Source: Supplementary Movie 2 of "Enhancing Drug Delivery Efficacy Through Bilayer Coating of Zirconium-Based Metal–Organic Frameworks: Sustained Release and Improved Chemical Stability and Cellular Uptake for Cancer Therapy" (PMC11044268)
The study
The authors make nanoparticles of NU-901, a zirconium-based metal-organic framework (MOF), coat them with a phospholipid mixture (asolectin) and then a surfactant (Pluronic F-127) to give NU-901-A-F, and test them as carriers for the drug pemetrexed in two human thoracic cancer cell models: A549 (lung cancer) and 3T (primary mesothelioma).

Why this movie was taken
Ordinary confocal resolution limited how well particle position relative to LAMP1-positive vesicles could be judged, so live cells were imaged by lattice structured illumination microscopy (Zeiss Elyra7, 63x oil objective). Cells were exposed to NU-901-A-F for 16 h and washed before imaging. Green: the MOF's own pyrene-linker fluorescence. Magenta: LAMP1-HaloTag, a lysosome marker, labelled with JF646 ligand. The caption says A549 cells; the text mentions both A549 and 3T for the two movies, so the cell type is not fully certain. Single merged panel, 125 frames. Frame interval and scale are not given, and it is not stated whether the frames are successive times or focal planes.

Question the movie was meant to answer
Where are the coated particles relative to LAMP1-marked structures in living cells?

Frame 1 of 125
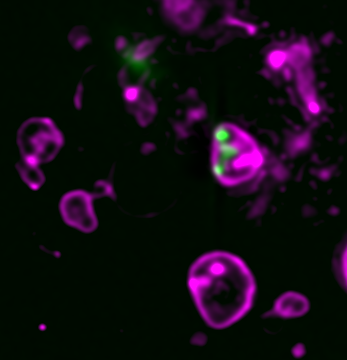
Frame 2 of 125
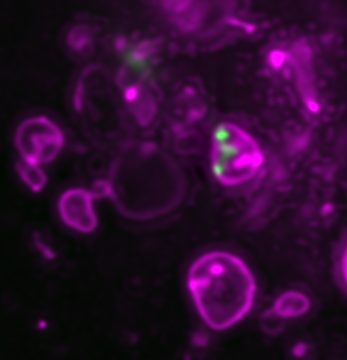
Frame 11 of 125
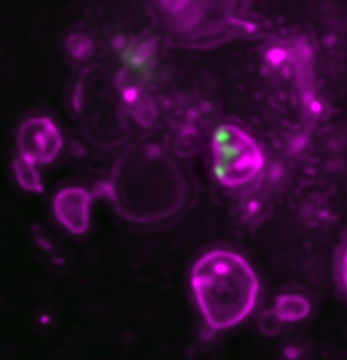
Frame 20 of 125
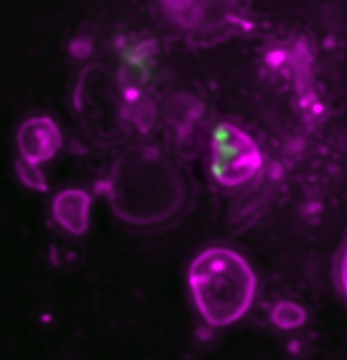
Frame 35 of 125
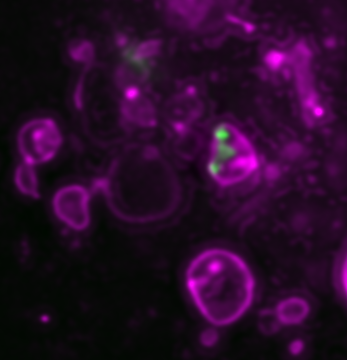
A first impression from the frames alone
LAMP1-poor sector of membrane exactly where the MOF lies. Seen: the three linker-positive bodies lie along one side of the compartment, and the LAMP1 rim there is much dimmer than on the far wall. In frames 103-125 the stretch beside the middle wedge is hard to see in the merged image, while LAMP1 stays visible at the end clusters. My notes call this rim thin but unbroken. Inference: the coated particles may adhere to the lumenal face and crowd out LAMP1's bulky glycosylated domain, or the membrane may be stretched or damaged there. Tilt, overlap of the two signals and the bright inclusion opposite could give the same contrast. A stable LAMP1-depleted contact zone would bear directly on whether cargo can escape.

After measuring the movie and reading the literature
Slightly dimmer lysosome wall beside particles, not bare
In the one lysosome at issue, the wall next to the drug-carrier particles is continuous and about 10-20% dimmer in a lysosome marker than ordinary wall; three empty lysosomes have similar or slightly weaker dim arcs, and the second loaded lysosome is brighter, not dimmer, beside its particle.

The test that would decide this, a general membrane dye or a focal stack with damage reporters, is not in these files. What can be measured is how LAMP1 brightness varies around the wall, in one loaded lysosome here and one in Movie 1.

The first reader saw a wall poor in LAMP1 exactly where the particles lie, nearly vanishing beside the middle wedge late on. A bare wall there would suggest a route for cargo to escape.

The dimming is real but small. Red equals blue in the frames checked, so LAMP1 can be read without the green, and alone it forms a closed ring in all eight frames viewed. Leaving out the brightest arc, the cargo side is at 0.83-0.92 of the ordinary wall in 8 of 8 time blocks (0.82-0.92 in the reliable blocks of). Hand-placed rays at frames 103-107 give a larger deficit, about 0.77. Contrast over the background shows less, 0.83-1.04. The striking part of the picture is the other side, where a LAMP1-rich inclusion makes an arc 1.36-1.74 times brighter than the rest, saturated early.

The claim of a stretch lost beside the wedge fails. In frames 103-107 LAMP1 peaks there at 83-89, with 41-43 just inside; rays at the end clusters give 86-88. The merged picture hid it because magenta had faded while green had not (partly inference).

Is the dimming due to cargo? A matched test took the dimmest arc of the same width in each lysosome. The loaded one gives 0.80-0.86; three empty ones give 0.81-0.93, so the ranges overlap, with the loaded one at the low end. Against my reading, its dimmest arc sits within about 25 degrees of the cargo in 8 of 8 blocks, though these are one object. In Movie 1 the wall beside the cargo is 1.12-1.35 times the rest in 6 of 6 blocks, the opposite sign. Chance position in one lysosome cannot be told from a weak effect.

The paper reports particles inside LAMP1 lysosomes; the passages read do not discuss rim density. Figure 6c, probably the same field, shows LAMP1 running past the cargo, which crosses depth obliquely, so tilt could contribute.

Exclusion of bulky glycoproteins at tight contacts is known at cell surfaces, and the LAMP coat is 5-12 nm thick. Seen: a closed wall, mildly dim on one side. Untested: the cause. Uneven wall, a bright opposite side and merged-colour display are enough, about 80% likely. Low interest.

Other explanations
1) Adherent particles crowd out LAMP1. For: dimmest arc on the cargo in 8 of 8 blocks of one lysosome. Against: small deficit, overlap with empty lysosomes, contrast over background near equal late, no repeat in Movie 1. About 10%; a contact below resolution cannot be excluded.
2) Stretched or damaged membrane. For: nothing specific. Against: rim closed where viewed. Not directly testable here. About 4%.
3) Green signal or crosstalk lowering magenta. For: none found. Against: in frames 103-107 the wall beside the strongest green is not the dimmest. About 4%.

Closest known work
Nearest opened: PMC6170634 (passages), a review of bulky glycoproteins such as CD45 excluded from close contacts, with 40-60% exclusion reported in 15 nm gaps. Same kind of mechanism; there cell surfaces and model membranes, here a lysosome wall and no demonstrated exclusion.
PMC3409847 (passages): LAMP coat modelled as compact, 5-12 nm thick. Same protein layer; no particles.
PMC3425083 (passages): polystyrene particles in lysosomes with a non-significant overall rise in LAMP-1; no rim distribution in the passages read.
PMC5127043 (title and opening only): endocytosed particles held in endosomes.
Six searches returned no paper on LAMP1 loss at a lumenal particle contact. What is left as new: nothing established; a possible mild thinning in 1 of 2 loaded lysosomes.

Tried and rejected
The first rim trace had a wrong centre. Traces in checks (loaded vesicle, early) and 14 left the rim in places. In a check, a trace that strayed on the upper right gave cargo/ordinary ratios near 0.94-0.99 in frames 7-61, which would weaken the dimming further; not relied on. A check slips near 255 deg in frames 17-56 and 67-96 (0.78-0.86 there, biased low). The single-point minima of a check (0.58-0.84 of median in three empty compartments) were an unequal comparison and are replaced by the matched arcs of a check. In a check the trace of the large dim empty lysosome has near-zero minimum contrast at places, so its values are less certain. Circular-shift ranks in a check were 0.03-0.19 for the loaded lysosome, on a partly wrong trace. A check output was cut off before frames 120-125.

